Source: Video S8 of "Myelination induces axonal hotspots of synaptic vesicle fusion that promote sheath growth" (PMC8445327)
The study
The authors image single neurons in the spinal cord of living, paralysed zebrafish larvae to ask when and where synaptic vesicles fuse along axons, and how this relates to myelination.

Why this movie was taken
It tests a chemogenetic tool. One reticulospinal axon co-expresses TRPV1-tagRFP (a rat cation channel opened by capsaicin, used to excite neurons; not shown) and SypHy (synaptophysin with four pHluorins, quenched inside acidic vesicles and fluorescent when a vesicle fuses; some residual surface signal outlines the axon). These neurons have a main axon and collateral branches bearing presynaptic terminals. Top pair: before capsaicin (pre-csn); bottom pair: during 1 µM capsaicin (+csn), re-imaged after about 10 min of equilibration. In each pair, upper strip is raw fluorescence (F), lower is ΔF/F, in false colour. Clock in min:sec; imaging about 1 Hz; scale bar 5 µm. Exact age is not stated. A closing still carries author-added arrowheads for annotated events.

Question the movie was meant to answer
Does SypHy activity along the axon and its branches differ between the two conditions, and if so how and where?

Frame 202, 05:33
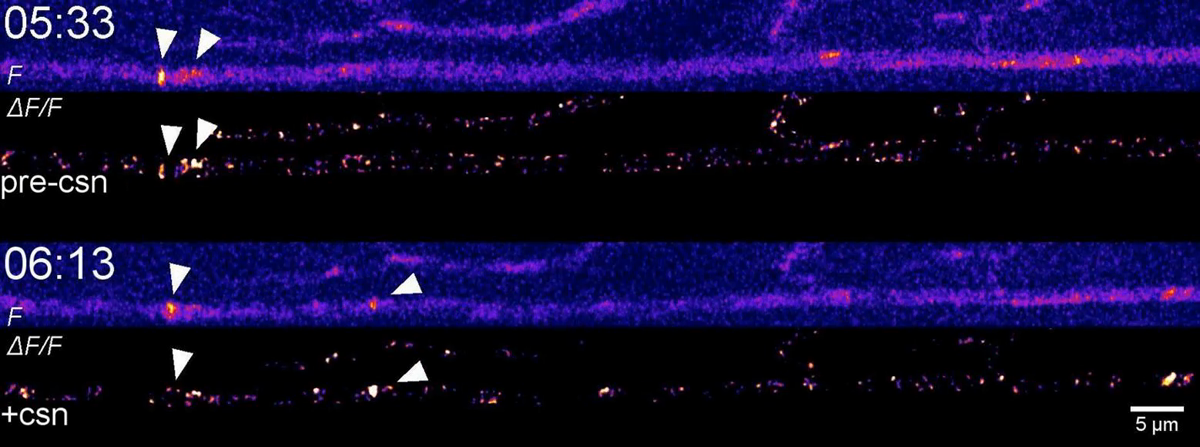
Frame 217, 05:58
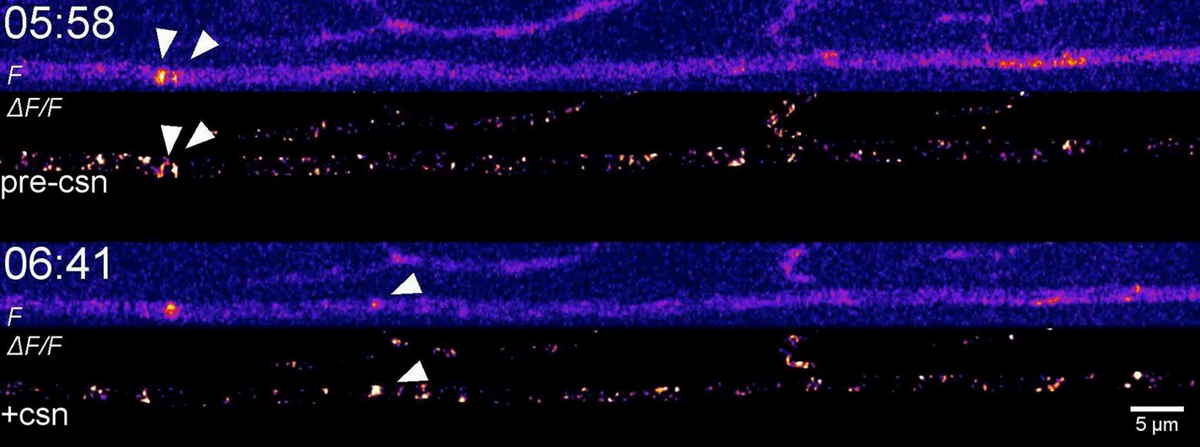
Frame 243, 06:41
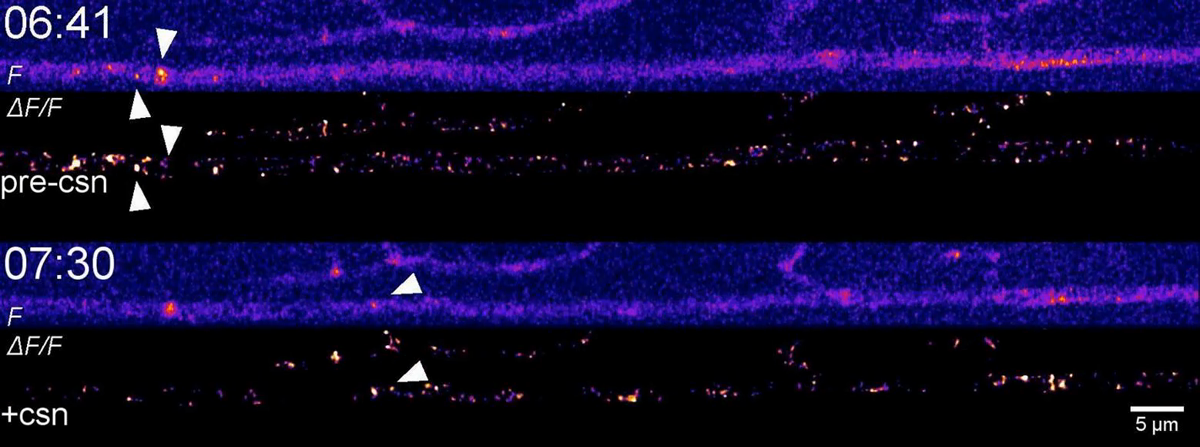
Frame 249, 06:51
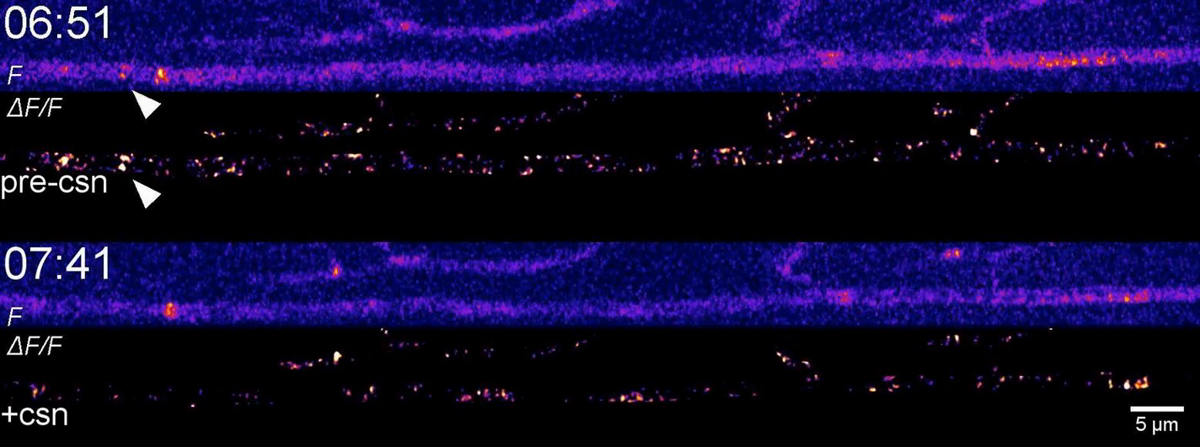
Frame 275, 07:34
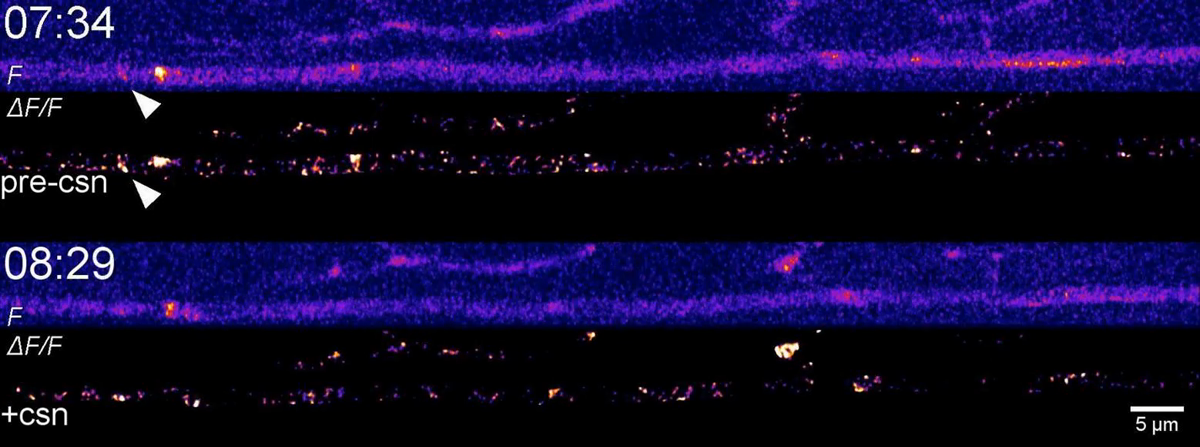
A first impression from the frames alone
A preferred stopping zone where mobile SypHy bodies halt from both directions and where in-place flicker later recurs. Seen: in capsaicin one body ran about 6 µm toward the pool and halted about 19 µm from it (05:42-05:56), then faded in place by 08:10. A second body left the pool side, ran about 16 µm the other way and halted about 17-18 µm from it at 08:44. The same short stretch brightened again at 10:26-10:41 and 10:52-11:18. Before the drug, a shaft spot lay within a few µm of the aligned place around 07:34-07:53. Inference: two opposite-moving cargoes halting within about 2 µm of each other suggests a local capture site, such as a nascent en passant release site, a microtubule end, a calcium hotspot or a gap between sheaths. Two halts could also be chance.

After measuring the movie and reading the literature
Two vesicle stops, but no proven stopping zone
In one fish nerve fibre two moving vesicle packets stop about 2 µm apart, one for only about 6 seconds, but stops are common along the whole fibre and this stretch has no more of them than most others, so a special stopping zone is not shown.

Synaptic vesicles and their precursors travel along axons and pause. A place where cargoes from both directions repeatedly stop could be a nascent release site. The first reader proposed one 17-20 µm from a bright pool in a single capsaicin-treated reticulospinal axon, on the strength of two halts.

What cannot be tested comes first. This axon carries no shown myelin, active-zone, calcium or microtubule marker, so no cause can be assigned, and two halts cannot exclude a weak preference.

The movements are mostly real. One body runs about 7 µm toward the pool, halts at 19.2-19.6 µm from frame 191 and fades in place over about two minutes. A faster body coming from the pool stands at 17.3-17.9 µm, but for only four frames, about 6 s; it then vanishes, and a spot about 9 µm further on may be the same body. A faint brightening follows at 16.5-16.8 µm.

The halts do not share one point: they are about 2 µm apart, which these images resolve. Another fast signal appears, by eye, to cross the zone.

Nor does the zone collect stops. It holds 1 of 32 strict stops, or 2 of 66 at a lower threshold, and about half of all windows hold as many. None of the 19 other strict stops on the x=200-820 shaft lies within 2.3 µm of the first halt, where 1.1 would be expected. Scrambled data gave no false strict stops, and injected long halts were recovered 25 of 25 times.

The test has limits. It recovered 0 of 25 four-frame halts, so it is blind to pauses like the second; a looser setting sees that pause but admits about 30 false stops in 128. The pool itself stands out by count only at the strict setting, though always by occupied time. By occupied time the zone ranks in the top 5-25%, nearly all from the first body.

One fact favours a weaker version. Before the drug, a bump of about 10% stood at 17.0 µm in all three time blocks, and Figure 6A, apparently this axon, shows a band there. The second pause and later brightenings fall within 1 µm of it. The one long halt missed it by 2.3 µm, and stops overall do not track bumps.

Figure 6A plots the first halt without comment; S1H shows a vglut1a particle halting at a SypHy site. Shared pause sites are established in cultured neurons and at worm microtubule ends.

I judge the grouping chance near an older swelling (70%), with a true holding site at about 20%.

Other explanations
A. A small static pool or varicosity at 17 µm that holds some cargo (about 20%). For: standing bump in 3 of 3 pre-drug blocks; a band about 17.5 µm from the pool in the paper's pre-csn kymograph; second pause and two late brightenings within 1 µm. Against: the first and only long halt missed it by about 2.3 µm; the bump is only about +3% in the first capsaicin block; stop positions overall do not follow bumps.

B. Heminode or sheath edge. For: the paper finds fusion hotspots there. Untested: no myelin marker in this movie or Figure 6A.

C. Microtubule end. For: worm vesicle precursors pause there in both directions. Untested: no marker, and that study needed at least 5 pauses and 10 traverses per site; here there are 2 halts.

D. Fusion in place. Possible for the late flicker. The first body was already bright while moving, so its light does not begin at the halt.

E. Artefact. Unlikely for the first body: present in F and ΔF/F for over 100 s. The nearby overlaid arrowhead (x≈386-420) was masked in the dwell tests. Noise remains possible for the flicker and for the flash at frames 390-395.

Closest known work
Nearest: PMC3103415 (opened): synaptic-vesicle and active-zone transport packets pause repeatedly at shared axonal sites, more than simulations predict; it cites Sabo 2006 (not opened) for pause sites becoming synapses. Same idea, with the statistics that are lacking here; different preparation.

PMC8445327 (opened, source): Figure S1H shows a vesicle particle halting at a static SypHy site in the same cell class, with a vesicle marker and no capsaicin.

PMC7873188 (opened): worm vesicle precursors pause at microtubule ends in both directions; about 73% pass. Many tracks per site rather than two.

PMC6739339 (opened): SypHy hotspots under myelin in reticulospinal axons, mostly near sheath ends, after bafilomycin; no halt tracking in the passages read.

PMC13202839 (search opening only): dense-core vesicle capture in a fly clock neuron.

Left as new: nothing established. Only the unproven possibility of a pre-drug swelling holding cargo on this one axon.

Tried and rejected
The first full-array script ran out of memory. Pre-drug ΔF/F is contaminated by the printed label at x<110, so F was used. A test counting pairs of dwells within 1 or 2 µm failed its positive control (including the pool gave p=0.18), so neither its nulls for the capsaicin shaft (p 0.15-0.90) nor its positives (pre-drug p 0, mmc5 p about 0.015, BoNT-B p 0) are used; the positives could be one spot split into several dwells. It was replaced by the window test with scrambled and injected controls. My first report said the detector flags the pool clearly; by count that holds only at the strict setting. In mmc2 and mmc5, initial bleaching or title frames were cut.

